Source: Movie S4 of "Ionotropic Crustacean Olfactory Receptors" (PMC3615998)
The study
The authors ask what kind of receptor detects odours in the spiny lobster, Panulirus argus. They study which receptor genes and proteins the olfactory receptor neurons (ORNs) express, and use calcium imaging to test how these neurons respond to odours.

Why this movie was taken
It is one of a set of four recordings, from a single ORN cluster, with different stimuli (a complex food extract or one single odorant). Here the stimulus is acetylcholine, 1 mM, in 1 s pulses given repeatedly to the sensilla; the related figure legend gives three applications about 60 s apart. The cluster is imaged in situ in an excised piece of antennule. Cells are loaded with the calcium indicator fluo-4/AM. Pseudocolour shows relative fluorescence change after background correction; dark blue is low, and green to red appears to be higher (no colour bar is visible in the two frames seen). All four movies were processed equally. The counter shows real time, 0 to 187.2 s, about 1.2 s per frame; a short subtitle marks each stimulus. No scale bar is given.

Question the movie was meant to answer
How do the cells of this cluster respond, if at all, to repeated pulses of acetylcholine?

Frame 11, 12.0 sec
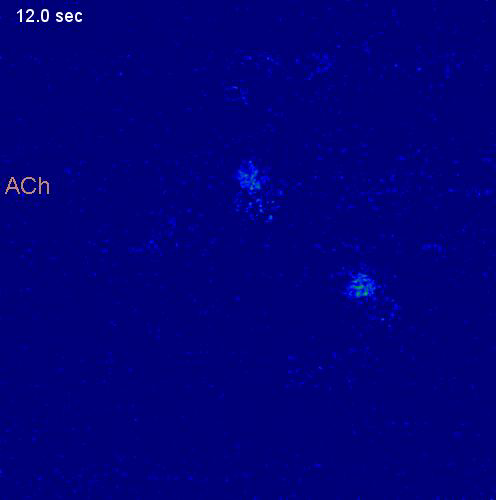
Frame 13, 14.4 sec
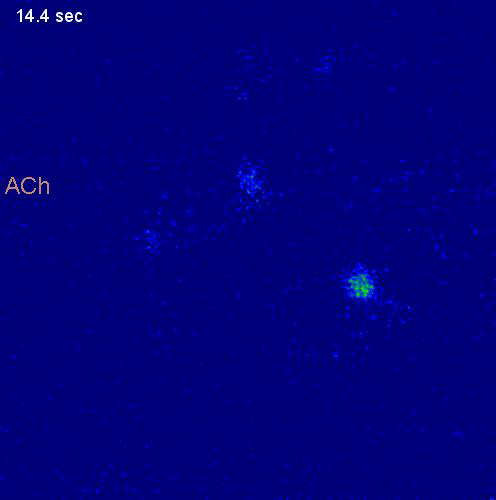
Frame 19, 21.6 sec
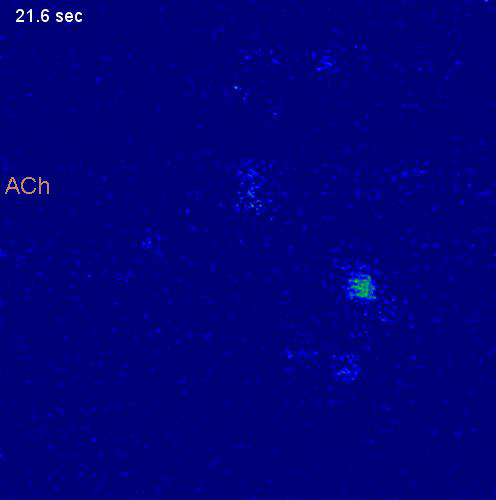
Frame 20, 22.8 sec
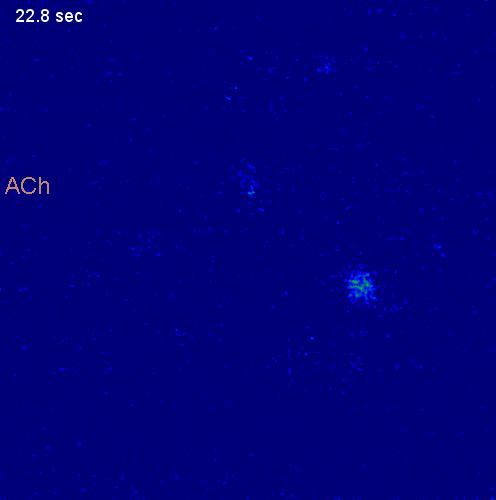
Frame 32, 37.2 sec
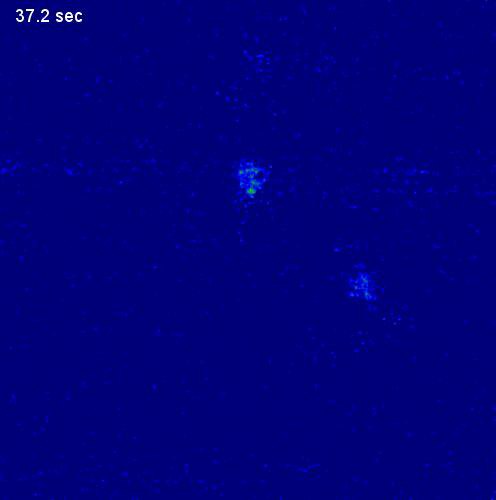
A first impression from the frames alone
One neuron alone answers all three acetylcholine pulses strongly, with onsets exactly 60 s apart. Seen: this soma is near baseline before each rise, jumps at 12.0, 72.0 and 132.0 s, stays raised for about 10 s and returns to baseline between responses. No other soma shows this pattern strongly. Established: lobster ORNs differ in odour tuning. Inference: a very sparse acetylcholine channel exists in this cluster. Whether an odorant receptor or a classical cholinergic receptor carries it is open. The second option is worth testing because arthropod olfactory afferents are generally thought to use acetylcholine as their own transmitter.

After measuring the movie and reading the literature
One lobster smell neuron answers acetylcholine repeatedly
In a cluster of lobster smell neurons one cell lights up strongly after each of three acetylcholine pulses, and the source paper already plots and names what is very probably this cell as its example of an acetylcholine-selective neuron.

Does one neuron of this lobster olfactory cluster answer all three acetylcholine pulses, and what would that mean? First, what could not be tested: there is no blank pulse, antagonist, dose series or second acetylcholine recording, so the receptor is out of reach, and everything rests on one cell in one cluster.

The response itself is real. Of 16 sites that become bright, only 1 rises strongly on 3 of 3 pulses. Its soma is dark beforehand and passes half of its rise at 12.0, 72.0 and 132.0 s. Its score at the true phase is reached at none of 41 other phases. Responses in the other movies start at the same frames, which therefore mark stimulus arrival; the subtitle does not. L-aspartate on the same schedule gives nothing at this place, 0 of 3 pulses.

Several measurements limit the first reading. The response lasts about 25, 24 and 18 s at half height, not 10 s, and weakens to 78%. Two faint sites also rise on all three pulses; one of them also rises weakly with L-arginine, so glow or flow is not excluded there. At the drift-matched position of the main soma, L-arginine evokes a brief weak transient on 3 of 3 pulses, and food extract a strong one on its single pulse. That may be a neighbour, as the food-extract peak lies near map cell 22, or the cell may be selective rather than exclusive. The movies do not settle this.

The paper already reports the finding. Figure 6B plots ORN30 with three strong acetylcholine responses, and its legend names it as responding robustly and exclusively to acetylcholine, 60 s between sweeps. A small late bump after the second pulse appears both in that row and in the movie soma. I infer that they are the same cell; position alone does not prove it. Weaker acetylcholine rows are plotted too. The exact 60 s spacing is the stimulus schedule.

On mechanism, the paper reports 0% responders to 1 mM carbachol, by established knowledge a general cholinergic agonist. That weakens a classical cholinergic receptor without excluding it, since the number of cells tested is not given. Muscarinic transcripts were later found in single lobster olfactory neurons. The authors favour ionotropic receptors; neither view is tested in this cell.

Verdict: sound observation, wrong duration, exclusivity open, already in the source paper; low interest.

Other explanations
1. Classical nicotinic or muscarinic receptor on this ORN, about 20%. FOR: P. argus single-neuron transcriptomes contain mAChRA and mAChRB; nAChR homologues in the transcriptome. AGAINST: carbachol 0%; stimulus goes to the contour washing the sensilla. Open: the number of cells tested with carbachol is not given, and a rare cell such as this may not have been tested.
2. Flow, valve or pressure artefact, about 4% for the strong cell. FOR: no blank pulse; the brief L-arginine transient at this place; the faint site at (326,63) also rises, weakly, with L-arginine (12, 4, 3) and with TET. AGAINST: nothing with L-aspartate, 0 of 3. For the faint sites this rival, or glow from bright cells, is not excluded.
3. Spontaneous rhythm coinciding with pulses, about 2%. FOR: rhythmic lobster ORNs exist. AGAINST: onsets exactly 50 frames apart at the shared onset frames, 3 of 3.
4. Display or drift artefact, under 2%. AGAINST: drift under 1 px, no duplicate frames, flat background.

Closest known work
PMC3615998 (opened; source) is nearest: same experiment, same pulses, response stated and plotted. Left as new: only descriptive details (per-pulse decrement and duration), visible in its Fig. 6B anyway.
PMC3325939 (opened, passages): lobster ORN calcium responses and rhythmic ORNs; no acetylcholine passage returned.
PMC7510291 (opened, passages): single lobster olfactory neurons express mAChRA and mAChRB, regarded as candidate receptors for synaptic or circulating signals; no ligand physiology in the passages.
PMC6150509 (opened, passage): several nAChR homologues, no expanded family.
PMC12991211 (opened, passages): juvenile P. argus ORN imaging with TET; no acetylcholine test in the passages.
PMC8113283 (abstract only): acetylcholine as transmitter of locust ORNs.

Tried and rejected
Locking of all bright sites at 42 phases in all three-pulse movies: 1 of 16 strong for acetylcholine. Third soma and central pair as acetylcholine responders: not locked. Subtitle as pulse time: irregular. Position as proof of ORN30: not decisive. TET sensitivity of this same soma: neither confirmed nor excluded. My earlier reading that L-arginine gave only a trivial rise was too simple: it is weak and brief but time-locked in 3 of 3 pulses. Searches for arthropod acetylcholine chemoreceptors found no closer case.

